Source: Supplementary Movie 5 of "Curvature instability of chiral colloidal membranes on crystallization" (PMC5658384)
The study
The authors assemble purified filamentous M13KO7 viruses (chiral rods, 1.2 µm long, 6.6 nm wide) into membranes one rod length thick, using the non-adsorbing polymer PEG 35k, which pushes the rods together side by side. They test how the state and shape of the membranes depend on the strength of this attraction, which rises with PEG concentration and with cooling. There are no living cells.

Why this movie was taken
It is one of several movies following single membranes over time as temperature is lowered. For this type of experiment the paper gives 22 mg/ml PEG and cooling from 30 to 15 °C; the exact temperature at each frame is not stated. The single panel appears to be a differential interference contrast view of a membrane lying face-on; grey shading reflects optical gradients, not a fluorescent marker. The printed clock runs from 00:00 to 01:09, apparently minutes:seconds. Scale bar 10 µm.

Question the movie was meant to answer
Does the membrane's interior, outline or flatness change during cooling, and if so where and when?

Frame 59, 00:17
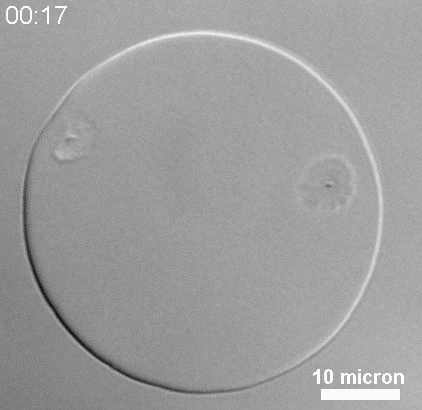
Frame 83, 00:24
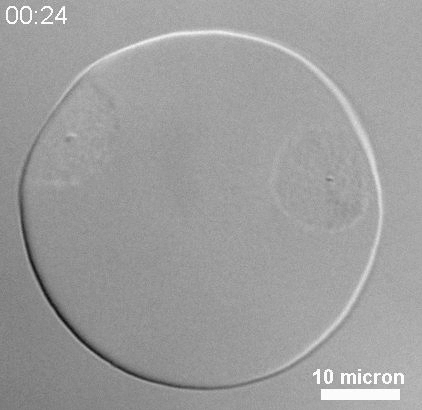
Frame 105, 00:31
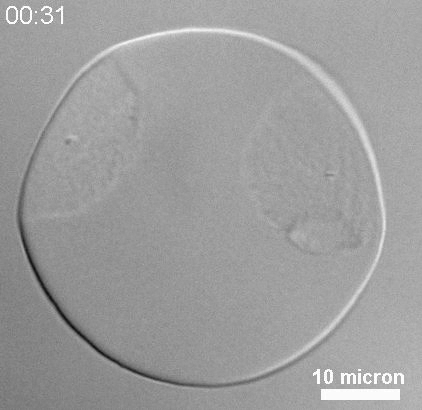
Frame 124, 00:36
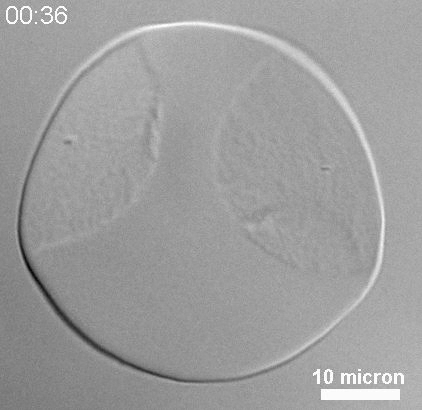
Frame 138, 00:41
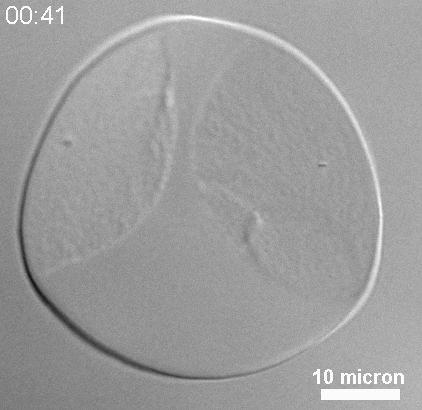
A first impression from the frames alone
The two domains carry opposite DIC shading from early in growth, long before they collide. Seen: soon after nucleation the edge-bound domain looks slightly brighter than the fluid and its partner slightly darker. The difference persists and ends as a brightness step across the seam that reaches the rim, against the background illumination gradient. Inference: the two domains may have chosen opposite states, such as opposite slope, opposite rod tilt or opposite sense of buckling. The seam could then be a wall between opposite states rather than an ordinary grain boundary, which would explain why it survives while creases within one domain fade. The notes mention the shading only after contact.

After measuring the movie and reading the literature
Opposite shading is real, fixed states unproven
Two crystal patches growing in a sheet of virus rods take on opposite brightness about half a minute before they meet, but in related movies 3 of 7 patches clearly reverse and single crystals hold both signs, so the shading more likely follows changing local inclination than two fixed opposite states.

Two tests that would settle the matter cannot be run on these files: rotating the sample under polarised light, and watching two clearly same-shade domains collide, since none do. Cause is therefore inferred.

What is seen is solid. As this membrane crystallises from two seeds, the right patch darkens by 7.7 grey levels by frame 33 and the left brightens by 9.0 by frame 39; equal rings in untouched fluid vary by 0.2. Contact comes about 100 frames later. The shade fills whole domains. Denser crystal alone should shift both the same way.

The idea of two fixed states fares worse. Around the two seeds here the sign does hold. But 3 of 9 domains across Movies 5-7 reverse throughout, all in Movie 7. While isolated, those three were all bright, so opposite signs are not the rule at birth. In 2 of 2 single-seed movies, one crystal carries both signs with broad smooth crossings. Here, the step beside the seam falls from +12.3 near the top to zero two-thirds of the way down and -4.9 near its lower end, while the ridge at the zero point stands 11-14 levels clear. Two facts favour the first reader: the ridge is strongest where the step is largest, and that part of the seam formed while the step was still positive. Opposite inclination may help a seam form; it is not needed to keep it. The paper's explanation, mismatched lattices, remains open.

The better reading is continuously varying inclination. A two-fold angular pattern occurs in 4 of 6 movies, peaking at 125-126 degrees in Movies 5, 6 and 7 and at 44 in bias-inverted Movie 10, against a shear axis at 42-46. That suggests birefringence of tilted rods. However, Movies 2 and 4 lack it, Movie 6 is mainly dipolar, and nearby fluid is shaded, so sheet slope must contribute.

One lead survives. Movie 10, nearly achiral and of a type called completely flat, gains this pattern on crystallising, and keeps it after focus recovers. Rod tilt spreading inward from the rim would explain it; shallow slope or DIC nonlinearity might too. One achiral membrane is all I examined.

Figures 1-4, text and supplement text do not discuss the shading. The source is the only paper opened; searches were limited.

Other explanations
A. Two discrete opposite states with a wall between. For: clean opposite signs from nucleation and no reversal at either Movie 5 seed; ridge strongest where the step is largest; Movie 7's top and right domains differed in sign near contact (about -5 and +2, frame 140) and left a ridge. Against: 3 of 9 reversals, both signs in 2 of 2 single crystals, and a ridge that remains where the step is now zero. Limit: that part of the ridge formed when the step was still positive (about +6 at y=210), so opposite shade may matter for formation though not survival. By birefringence, opposite tilts along one axis would look alike. Likelihood 0.15.

B. Ordinary DIC gradient of a buckled sheet alone. For: Movies 2 and 4, and partly 6, are dipolar; the paper measures buckling of micrometres (Fig. 3d); nearby fluid shades. Against: the two-fold pattern tied to the shear axis in 4 of 6 movies. Likelihood 0.25.

C. Ordinary grain boundary from lattice mismatch, the paper's explanation of the seam. Compatible with A failing and with my reading; not tested here.

D. Density rise on crystallising. Against: predicts one sign. Likelihood 0.03.

E. Drift or focus. Against: nulls. Movie 10's pattern persists at 4.3-5.7 after rim sharpness recovers (32-36 against 31 at start). Likelihood 0.03.

F. Seed speck sets the sign. The signal fills whole domains, so the speck is not the signal; whether it sets initial tilt is untested.

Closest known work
Nearest paper, and the only one opened: PMC5658384 (source). Same: membranes, seams, ridges, buckling, rod tilt at ridges and edge. Left as new here: early opposite DIC shading, reversal of whole domains (3 of 9), sign change of the step along one seam, and a two-fold shading tied to the optical axis (4 of 6 movies).

PMC10097662 (isotropic DIC): abstract seen only, not opened; states that DIC interferes two polarised waves with shear and bias.

Searches returned no closer open paper, but did not return well-known colloidal-membrane work either, so coverage is poor. Polarised-light work on edge tilt in fluid virus membranes is recalled and probably source ref. 29; not opened.

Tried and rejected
- 'All four Movie 7 domains reverse', from fixed rings: narrowed after radial profiles. Mid-left is mixed in sign; 3 of 4 reverse cleanly.
- The -10.4 step as a reversal across the ridge: narrowed, since the ridge is not detectable there.
- Steps measured close to the ridge are irregular (+11.3 to -11.4) because wrinkles intrude.
- Movie 7 top/right as a same-shade seam: rejected; they differed at contact.
- Seed azimuth as predictor of early sign: fails for Movie 7.
- Pure dipole: fails in Movies 5, 7, 10. Pure two-fold: fails in 2 and 4.
- Movie 10 as shading-free control: it is shaded.
- Movie 6 centre: mixed grains near zero; right domain weakly negative, then +2 late in the small ring only. Neither counted as clean.

